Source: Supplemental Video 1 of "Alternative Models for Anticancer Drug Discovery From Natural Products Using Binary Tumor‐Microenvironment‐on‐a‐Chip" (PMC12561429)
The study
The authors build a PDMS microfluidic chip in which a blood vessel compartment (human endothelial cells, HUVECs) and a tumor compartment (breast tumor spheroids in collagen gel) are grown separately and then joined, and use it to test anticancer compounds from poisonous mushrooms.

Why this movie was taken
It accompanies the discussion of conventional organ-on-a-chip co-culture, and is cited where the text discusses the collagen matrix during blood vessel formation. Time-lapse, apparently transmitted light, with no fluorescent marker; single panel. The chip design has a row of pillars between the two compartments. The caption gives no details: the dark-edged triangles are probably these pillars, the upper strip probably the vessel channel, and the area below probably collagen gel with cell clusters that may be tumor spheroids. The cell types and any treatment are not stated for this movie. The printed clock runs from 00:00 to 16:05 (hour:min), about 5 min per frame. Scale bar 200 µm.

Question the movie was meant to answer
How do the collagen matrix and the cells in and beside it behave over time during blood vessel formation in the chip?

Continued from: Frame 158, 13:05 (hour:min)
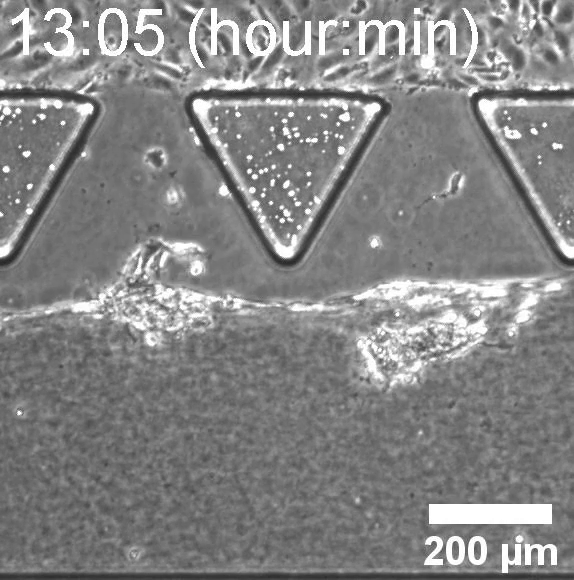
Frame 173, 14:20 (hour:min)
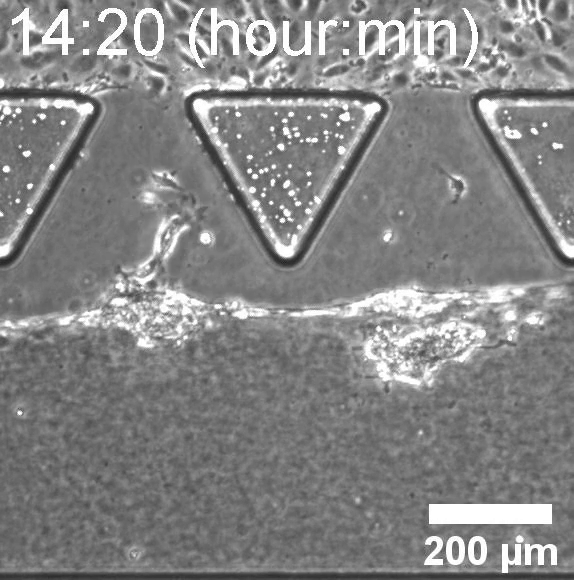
The merged mass rebuilds its strand within about 15 minutes, so the 13:05 collapse cost the cells their anchor but not their capacity to spread. By 13:20 several elongated cells rise together with a broad, thin tip, probably a lamellipodium. The tip forks by 13:40, withdraws by 14:10, then extends again to about 130 µm by 14:20, reaching or overlapping the isolated cell's lower end. Side protrusions fan from the base while the strand narrows to a few cells in file.

The isolated cell regains fine processes by 13:40, flattens into a spindle and moves about 35 µm gelward, which argues against death as the cause of its rounding. The two may be about to join, though neither pulls visibly on the other. In the other gap, the spindle cell's main process now points toward the channel instead of the gel, suggesting unstable polarity.

The collagen margin sinks only about 10–15 µm. The compact cluster rounds its side point, but its far edge and the deep marks hold.

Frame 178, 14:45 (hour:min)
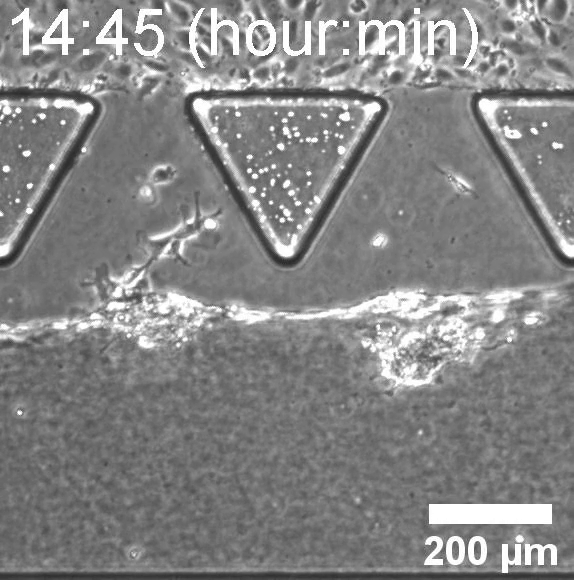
The merged mass's strand fails to join the isolated cell and redirects toward the central pillar, so the union I thought possible at 14:20 did not happen. Its broad tip draws away by 14:25–14:30, meets the round body that had come off the mass, and then leans over with that body at its end. The body moves with the tip, about 20 µm channelward overall, so it has probably been captured by adhesion. By 14:45 the tip has narrowed into spiky processes about 30 µm short of the wall, while new protrusions fan from the base toward the outer pillar: exploration continues without a firm anchor.

The isolated cell withdraws its processes and becomes compact, as before. In the other gap, the angular cell abruptly becomes a thin, two-ended spindle between 14:40 and 14:45, again showing unstable polarity.

The compact cluster's dense body narrows from both flanks, probably through contraction, though focus may contribute; its far edge holds. The collagen margin moves only about 3–6 µm deeper in these 25 minutes, which continues its slow creep of roughly 10 µm per hour, and the deep marks stay fixed.

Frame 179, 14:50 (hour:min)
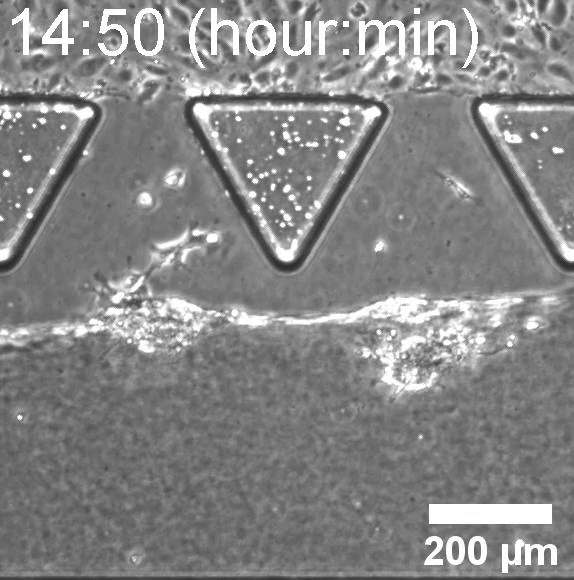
The merged mass's strand loses reach again, which fits contraction outpacing weak adhesion on the bare chip surface. With the field's drift removed, its tip, still carrying the captured round body, swings about 15 µm toward the gel and ends farther from the central pillar. The spiky processes seen at 14:45 are no longer visible, and the protrusions fanning from the base look reduced. A focus change could hide such thin structures, but not the swing.

The isolated cell shifts about 20 µm toward the central pillar in five minutes and stays compact, separating from the small bright body beside it, which holds its place. That is fast for crawling, so the cell probably recoiled after a local attachment failed, or was moved by fluid. The whole field jumps about 8 µm in the same five minutes, so a jolt may have broken both weak holds. The spindle cell in the other gap keeps its shape and orientation.

The collagen margin, compact cluster and deep marks do not move measurably against the pillars, but at its recent pace the margin would move only about 1 µm in five minutes, so this does not show that retraction has paused.

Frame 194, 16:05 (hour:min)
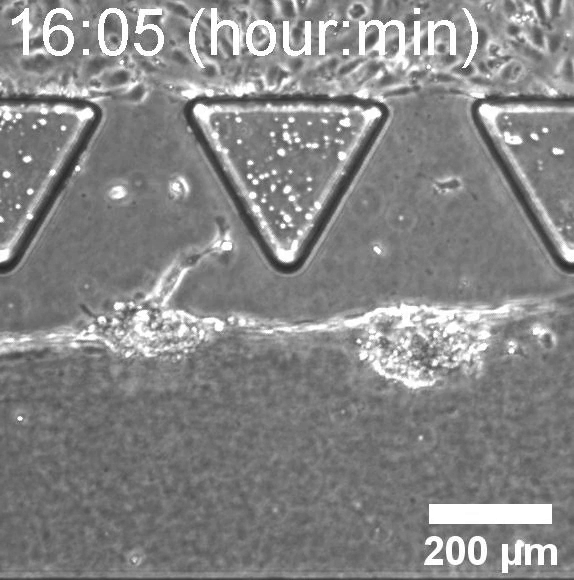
The merged mass again reaches for the central pillar and again fails to hold it, so the cells stay motile but gain no lasting anchor. By 15:00 a broad, thin tip, probably a lamellipodium, spreads past the captured body; by 15:15 a forked process nearly meets the wall, then withdraws by 15:30. The strand straightens, raises spiky processes that come close again around 15:50, and shortens by 16:05. The captured body stays at the tip, supporting true attachment.

The isolated cell flattens, then rounds, while the neighbouring body approaches, then ends farther away; drift remains possible. The spindle cell shortens. Channel cells line the openings without entering, so no vessel layer re-forms on collagen.

The compact cluster withdraws its far-side projections after 15:30 and rounds up, and nearby cells separate, weakening my bridging reading at 13:05. The margin sinks roughly another 10 µm, the same slow creep as over the previous hours. Deep marks stay fixed: the cells stripped the pinned margin, while the bulk collagen held.

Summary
Cells on the channel side grip a soft collagen gel that is held between pillars only by adhesion, and probably pull on it through actomyosin. From 00:00 to 01:45 they spread from a loose pile into sheets across both gaps. By 02:50 they advance as collective fronts, stretching their links to the channel; most visible links fail between 04:10 and 05:10. The detached masses draw the collagen margin inward, and one merges with the looser cluster by about 05:40. The margin reaches the pillar tips by 10:00, leaves the central tip by 10:55 and becomes a taut cable joining the two masses. By 16:05 it lies roughly 300 µm deeper than at the start. Retreat is fastest, near 55 µm per hour, at 05:05–05:40, then slows to about 30 by 06:40 and about 10 from 12:05 on, without stopping. The compact cluster, displaced from about 07:15, ends against the margin. Stranded cells and strands from the merged mass explore the cleared space but never rebuild a layer.

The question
Partly. The movie shows clearly that the pinned collagen margin does not withstand the cells: it is intact at 00:00, replaced by smooth, apparently gel-free space behind the masses at 04:30 and 07:15, and a continuous line beyond the pillars at 12:05 and 16:05. The deep gel holds, since its own fine texture, and not only isolated marks that could lie on the chip surface, stays fixed. Cells beside it detach with the margin, and channel cells later line the openings without re-covering the collagen. The movie does not show a vessel forming. Without labels, a cell-free gel or a gel without clusters, it cannot say which cells pull, or separate contraction from digestion. In another chip, tumor spheroids alone pulled collagen off a weakly adhesive coating (PMC11323005), so the clusters could contribute.

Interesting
1. The margin retreats about 300 µm, yet after 09:05 gel displacement falls from tens of µm beside it to under 2 µm roughly 100–150 µm deeper. The gel just ahead is therefore squeezed, which supports compaction, but digestion may add to it. I am confident of the retreat and the local strain, less of the mechanism. Reflectance imaging of fibrils with embedded beads, with blebbistatin or an MMP inhibitor, would separate them.

2. The merged mass repeatedly builds strands of several cells that reach or approach the central pillar, then lose hold (on by 10:35, off by 11:10; on at 12:55, off by 13:00; near at 15:15, withdrawn by 15:30). Contractile tension may exceed adhesion to bare PDMS or glass. I am fairly confident of the cycle, less of its cause: an isolated cell lost its pillar hold in the same five minutes as the first strand, and the field shifted during the second failure, so disturbances may also matter. Fibronectin-coated pillars or myosin inhibition should prolong contact. Lineage labels would show whether the strands are endothelial or tumor cells.

3. Channel cells stay elongated at the openings from 12:05 to 16:05 without entering, though isolated cells crawl or re-spread beyond. Junctional tension along that edge, or a poorly adhesive floor, may stop them. This is a guess; VE-cadherin imaging, laser cutting of the edge and a coated floor would test it.

4. From 05:20 to 07:15 a small rounded body travels from the compact cluster's edge across the gel and the cell band to the channel side, about 220 µm, with little deflection. It probably moves in fluid above or below the gel, which would mean the gel is not sealed to the chip. A depth stack or a dye in the channel would test this.

